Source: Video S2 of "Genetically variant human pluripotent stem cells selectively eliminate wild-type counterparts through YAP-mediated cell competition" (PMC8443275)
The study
The authors grow diploid human pluripotent stem cells alone or together with aneuploid sublines that arose in culture, and ask whether and how the two kinds of cell affect each other.

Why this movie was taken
It is a cell confrontation assay, which brings two populations together at a defined border. H7 wild-type-RFP cells (diploid, expressing H2B-RFP, a nuclear label; red) and H7 variant-GFP cells (gains of chromosomes 1, 12, 17q and a 20q copy number variant; green) were seeded in separate chambers of a silicone insert on vitronectin. A day later the insert was removed, leaving a gap of about 500 µm, and the cells were grown in E8 medium. Single panel, red population on the left, green on the right, over a grey image whose type is not stated. The movie opens with a title card. The printed clock, apparently hours:minutes:seconds, ends at 76:00:00; the methods give 1 h or 4 h intervals depending on the microscope, and which was used here is unclear. No scale bar is visible in the frames supplied.

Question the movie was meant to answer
How do the two populations and the border between them behave before and after they meet?

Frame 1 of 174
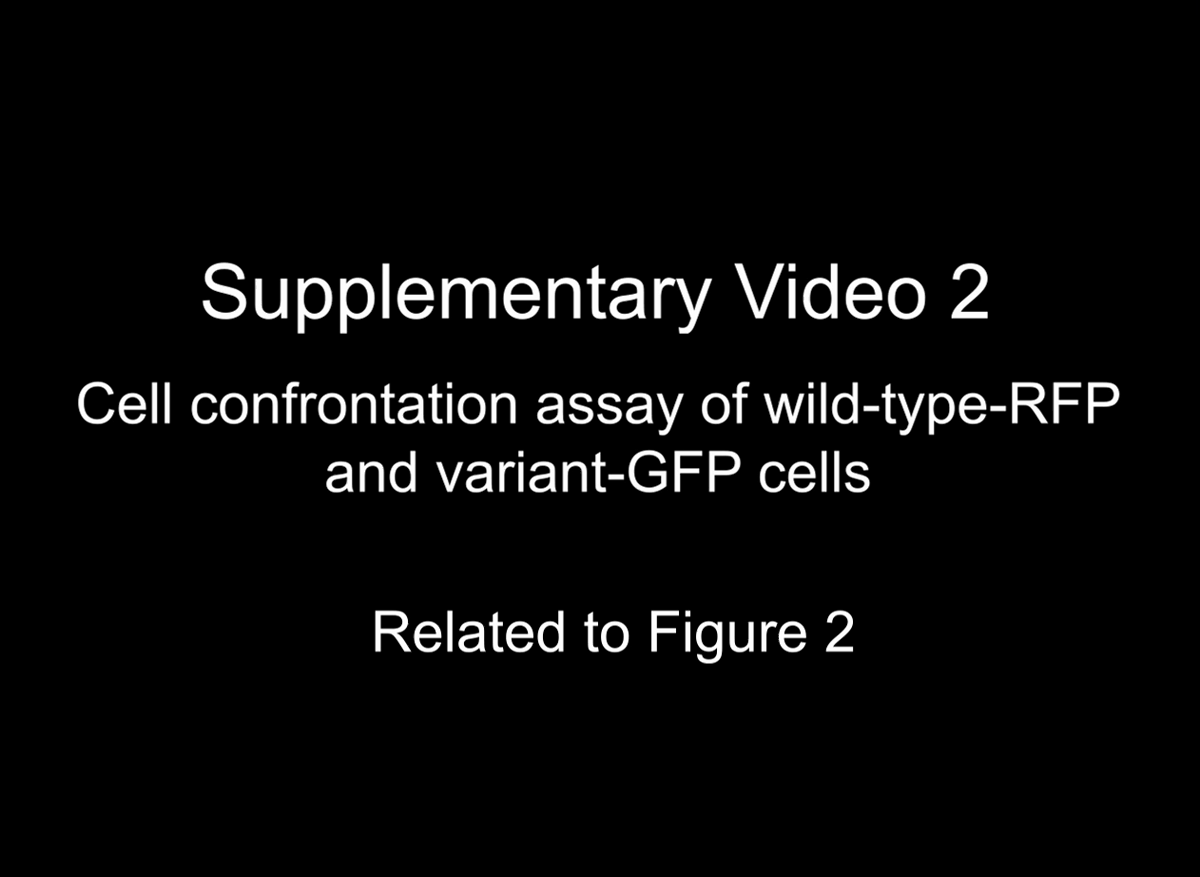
Human pluripotent stem cells grow as epithelial sheets, joined by E-cadherin junctions and gripping the vitronectin coat mainly through integrin αvβ5. In E8 medium, FGF2 and insulin signalling support their self-renewal and survival. When an edge is freed, such sheets generally advance as border cells extend lamellipodia and crawl, while division behind them adds cells and raises density.

Here two such sheets face each other across a cell-free gap of about 500 µm. The diploid wild-type cells carry H2B-RFP, which sits in chromatin and so lets nuclei, mitoses and condensed dying nuclei be followed. The GFP-marked variants carry extra copies of chromosomes 1, 12 and 17q and of a 20q segment. In other work, the 20q gain protects against apoptosis through BCL2L1 (BCL-XL), and variants of this kind often outgrow diploid cells. Before contact, each sheet shows its own spreading; after contact, the border could stall, intermix or shift toward one side. A shift could come from faster growth, pushing, crowding-induced death or active elimination, and border position alone would not separate these.

The movie is still on its title card, so no cells are visible and the state of either sheet cannot yet be judged.

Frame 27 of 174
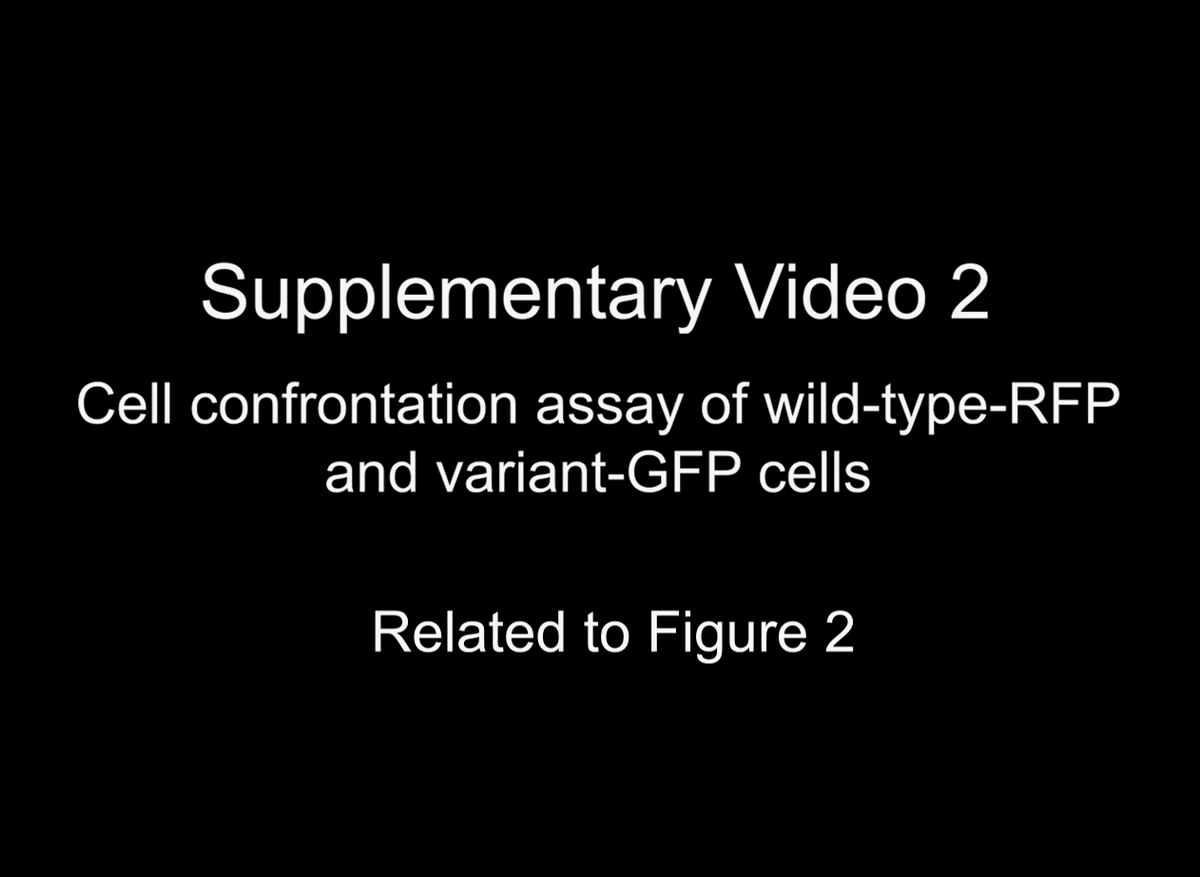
Neither cell sheet has come into view yet: the movie is still on its title card, so this interval tells us nothing about how the wild-type or variant cells spread, divide or die. No culture time has visibly passed either, because the printed clock has not appeared, and these frames should not be counted as hours of growth.

The first frames with cells will set the baseline that everything later depends on: whether the two sheets start at similar density, how straight and how far apart their freed edges are, and whether condensed H2B-RFP nuclei are already present among the wild-type cells before any contact. If the sheets start unequal in density, a later border shift could partly reflect that head start rather than an effect of one population on the other.

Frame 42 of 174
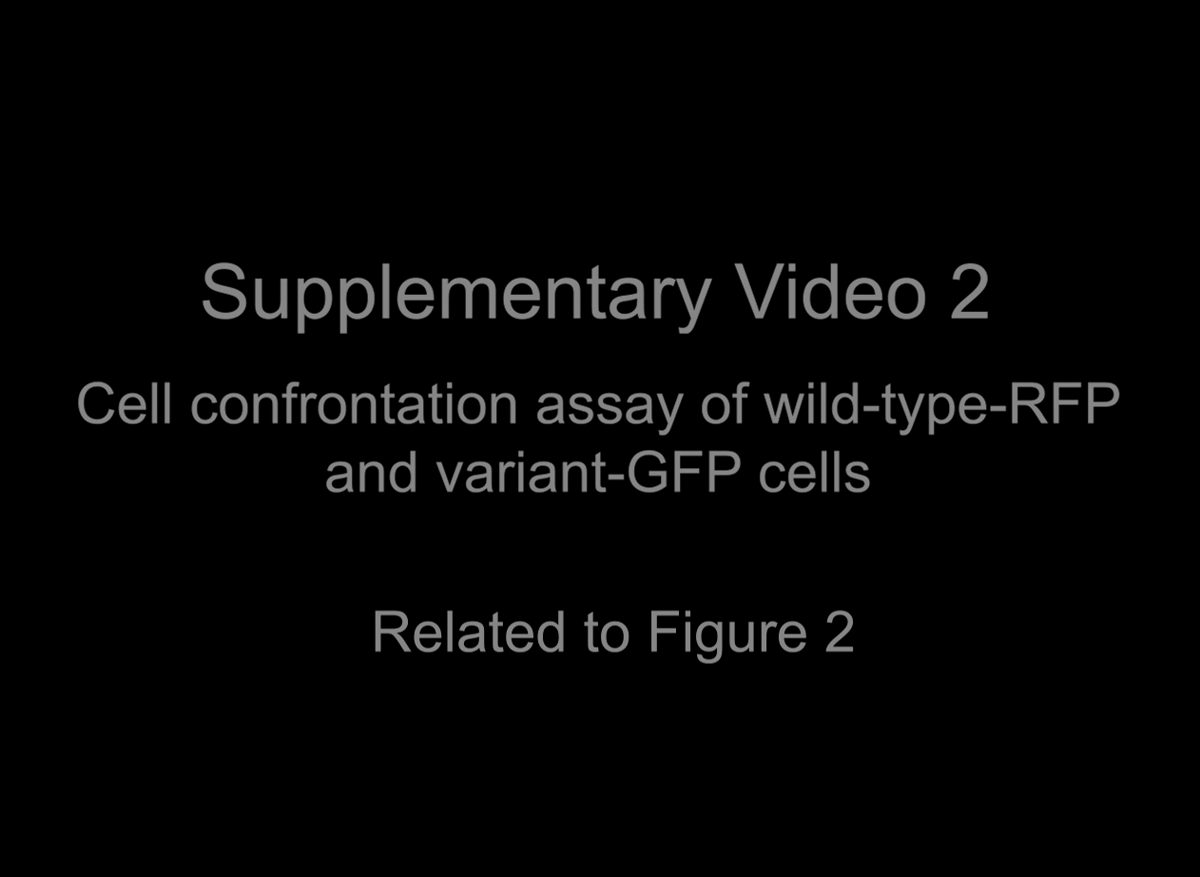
The wild-type and variant sheets are still out of view: the title card is only fading out, so this interval adds no evidence on spreading, division or death in either population, and no culture time has passed on a printed clock.

When the cells appear, the two markers will not be equally informative. H2B-RFP marks wild-type chromatin, so if the image is sharp enough to separate neighbouring nuclei, their spacing could report crowding near the border; in a wide field of packed cells they may merge. Where the GFP sits in the variant cells is not stated; if it fills the cytoplasm, it would outline the variant sheet well but make individual variant cells harder to count. Comparing the two signals' areas or brightness would therefore not compare cell numbers directly. The safer test will be each population against its own earlier state, before and after contact.

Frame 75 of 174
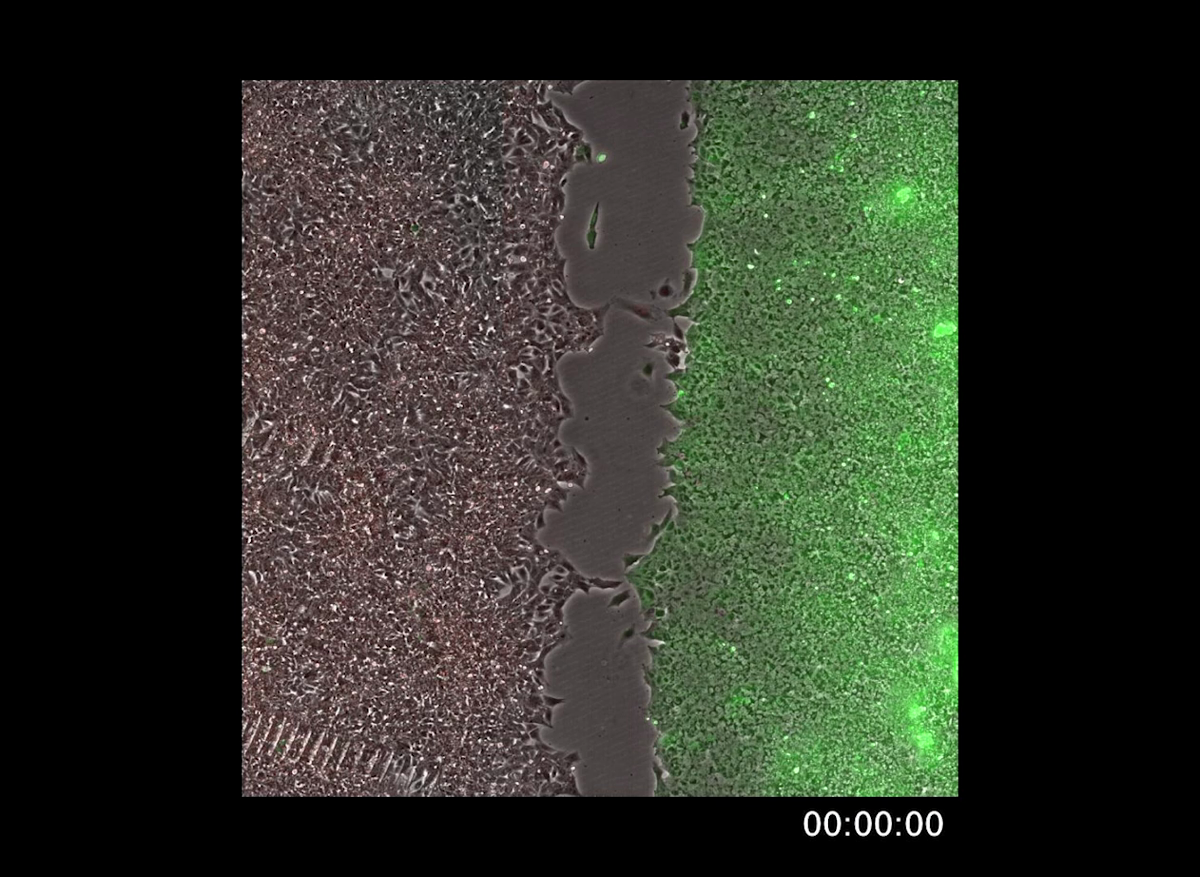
Both sheets are now visible at 00:00:00, and they do not start alike. The variant cells form a tightly packed, nearly continuous sheet right up to their freed edge, while the wild-type layer is more open, with spread, angular cells and small spaces between them, especially along the gap. The variants therefore probably begin with a density advantage at the edge, from better survival after plating, faster growth or simply uneven seeding, and this predates any broad contact.

The gap is mostly open, but a few elongated cells already lie within it, and thin cellular strands cross or nearly cross it at two places. Some cells may thus touch before the main fronts meet. Scalloped edges suggest uneven attachment or early spreading, though one time point cannot show movement.

H2B-RFP is faint. An isolated bridging cell shows an RFP-positive centre, but nuclei in the packed wild-type layer are not separated, so neither density nor death can be counted there. GFP brightens away from the border, which may reflect expression, layering or illumination.

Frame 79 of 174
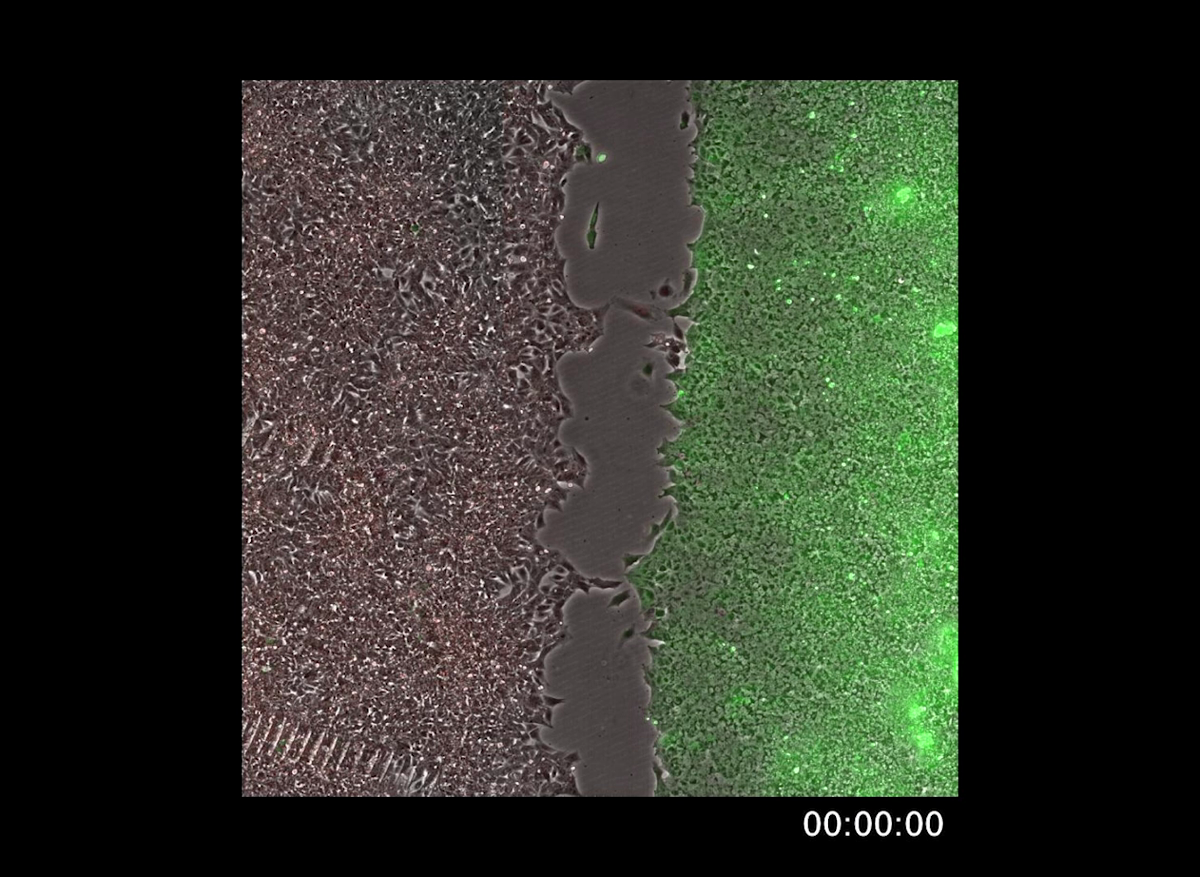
Neither sheet has moved, because the clock still reads 00:00:00 and every border cell keeps its shape and position. This is one held time point, so it cannot be read as a pause in migration or as the fronts holding each other back.

The same view does refine the baseline. The spindle-shaped cell isolated in the gap near the wild-type edge carries GFP, as does a small bright body on that edge, so a few variant cells or their debris probably lie ahead of the main variant front already, perhaps left by seeding or dislodged when the insert was lifted. The cell in the upper bridge has a faint RFP tint and is probably wild-type. Weak GFP flecks also sit within the wild-type layer, though these could be autofluorescent debris. Isolated GFP signal on the wild-type side later would therefore not by itself prove invasion; displacement of the continuous front would be stronger evidence.

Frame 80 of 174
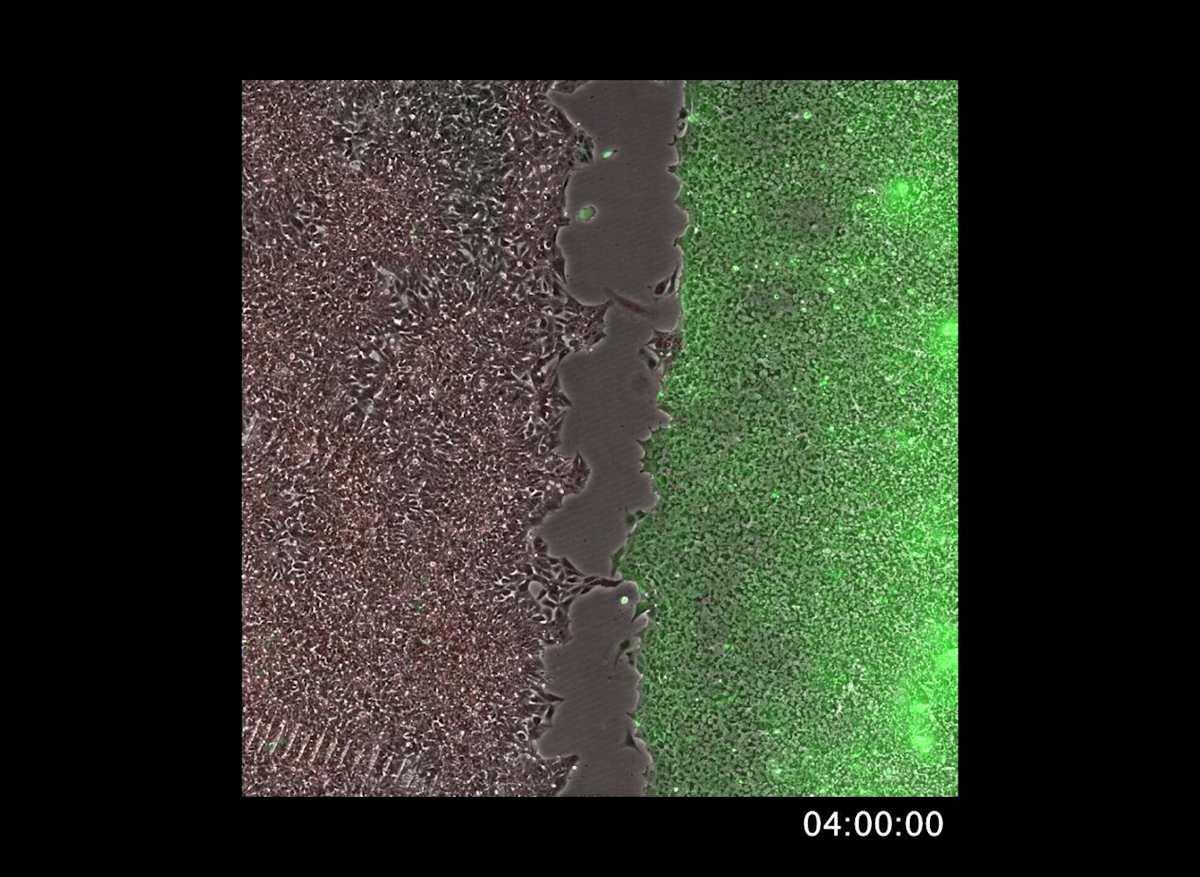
The variant sheet is already spreading into the free space, while the wild-type front has barely moved. Over 4 h the variant front has advanced along most of its length by roughly a tenth to a fifth of the gap, still as a compact, continuous sheet. Broad contact has not happened, so this difference cannot come from the fronts meeting. Border cells probably crawl by lamellipodia while crowding behind them is relieved outward; division alone would add few cells in 4 h. The looser wild-type layer could absorb new cells into its spaces before its edge moves, so its stillness need not mean weaker motility.

The lone GFP-positive spindle has pulled in its long ends and become a compact oval with a ruffled rim. It could be entering or leaving mitosis, losing grip or re-spreading; no separate daughters are visible. A second, brightly rounded GFP-positive cell lies beside the lower bridge. The RFP-tinted bridge cell persists, and a small, probably wild-type cluster at the variant edge now lies closer against the advancing sheet, so limited local contact precedes the main encounter.

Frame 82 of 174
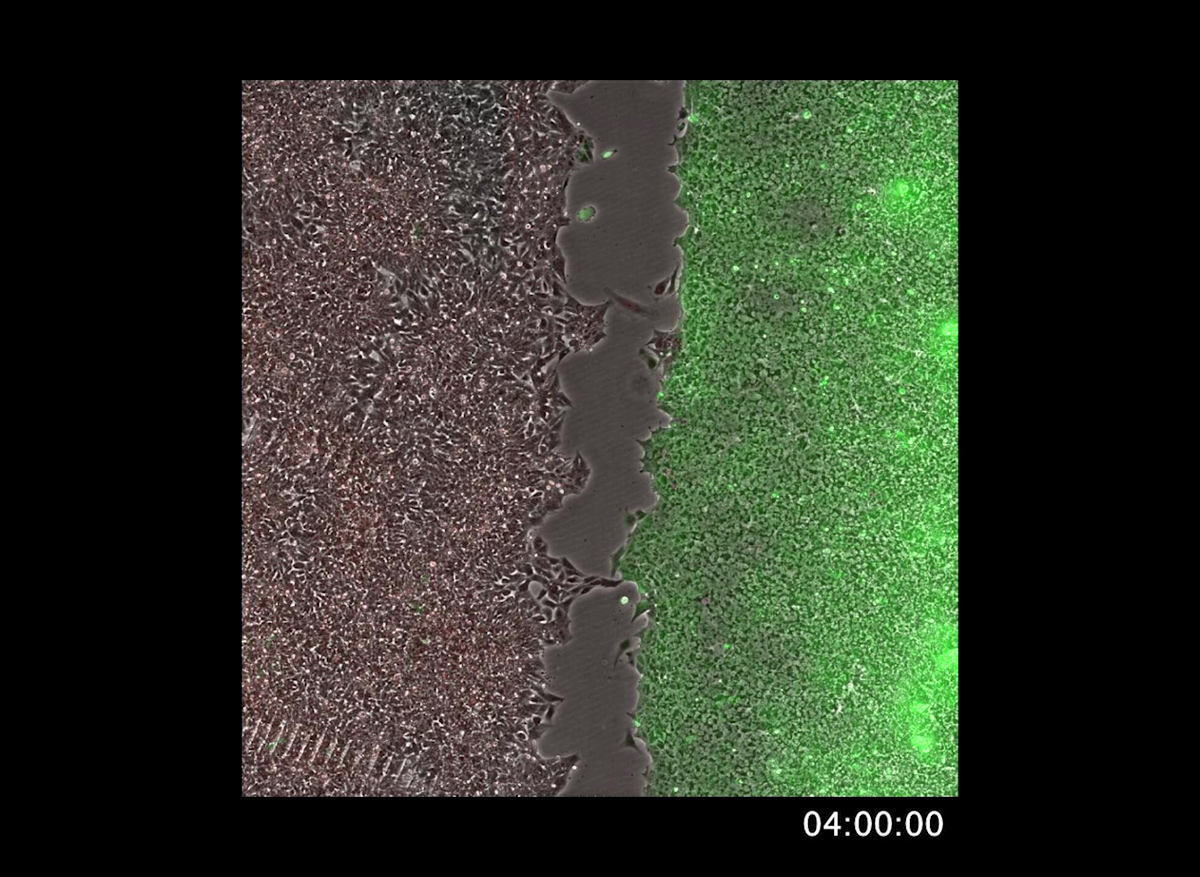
Neither sheet has changed, because the clock still reads 04:00:00 and all border cells, the bridges and the lone rounded GFP-positive cell are as they were. This is the same time point held on screen, so it says nothing about a pause in spreading.

The lower bridge is clearer here: a chain of elongated cells, continuous with the wild-type layer, reaches the variant edge. These cells are probably wild-type, although their RFP is too weak to be sure. Stretched cells like these are probably held by adhesions at both ends, so the first contact is through a few tethered cells rather than a packed front.

The jump from 0 to 4 h suggests coarse sampling. Mitosis in human pluripotent cells typically takes about an hour, and a dying cell can round and detach within a few hours, so many divisions and deaths would fall between images. It also makes my matching of the rounded cell to the earlier spindle cell less certain.

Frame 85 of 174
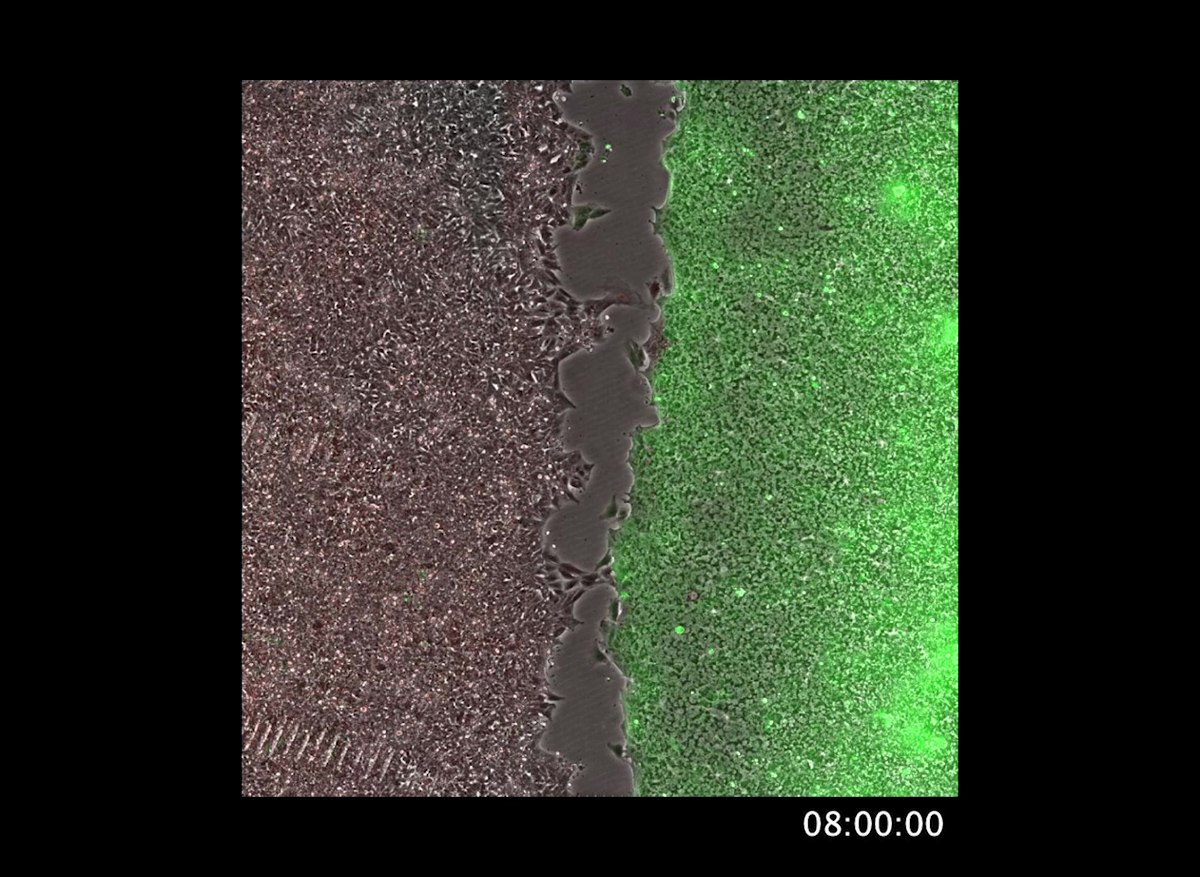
The variant sheet keeps spreading as a compact, continuous front, while the wild-type cells mostly fill in their own layer. Over these 4 h the variant edge advances by roughly a fifth of the remaining gap, and the wild-type edge gains only a little, in patches. The open areas among the spread wild-type cells have become smaller and more evenly packed, supporting the idea that new or rearranging cells are absorbed there before they can push the front outward. The fronts are still largely apart, so this asymmetry need not involve an effect of one population on the other. Nor does it show that wild-type cells spread poorly: in the companion confrontation of wild-type with wild-type cells, both fronts advance about equally over the same 8 h. The sparse wild-type edge in this dish is probably a large part of the difference.

The lower bridge has thickened from a thin chain into a cluster reaching the variants, so contact is widening locally. The compact GFP-positive body has spread again against the wild-type edge and now appears as at least two adjoining cells, one tapered and one broad. That fits a division, although the original spindle was pinched in the middle and may already have been a pair. A smaller GFP-positive body nearby has broken into bright fragments, probably a dying cell.

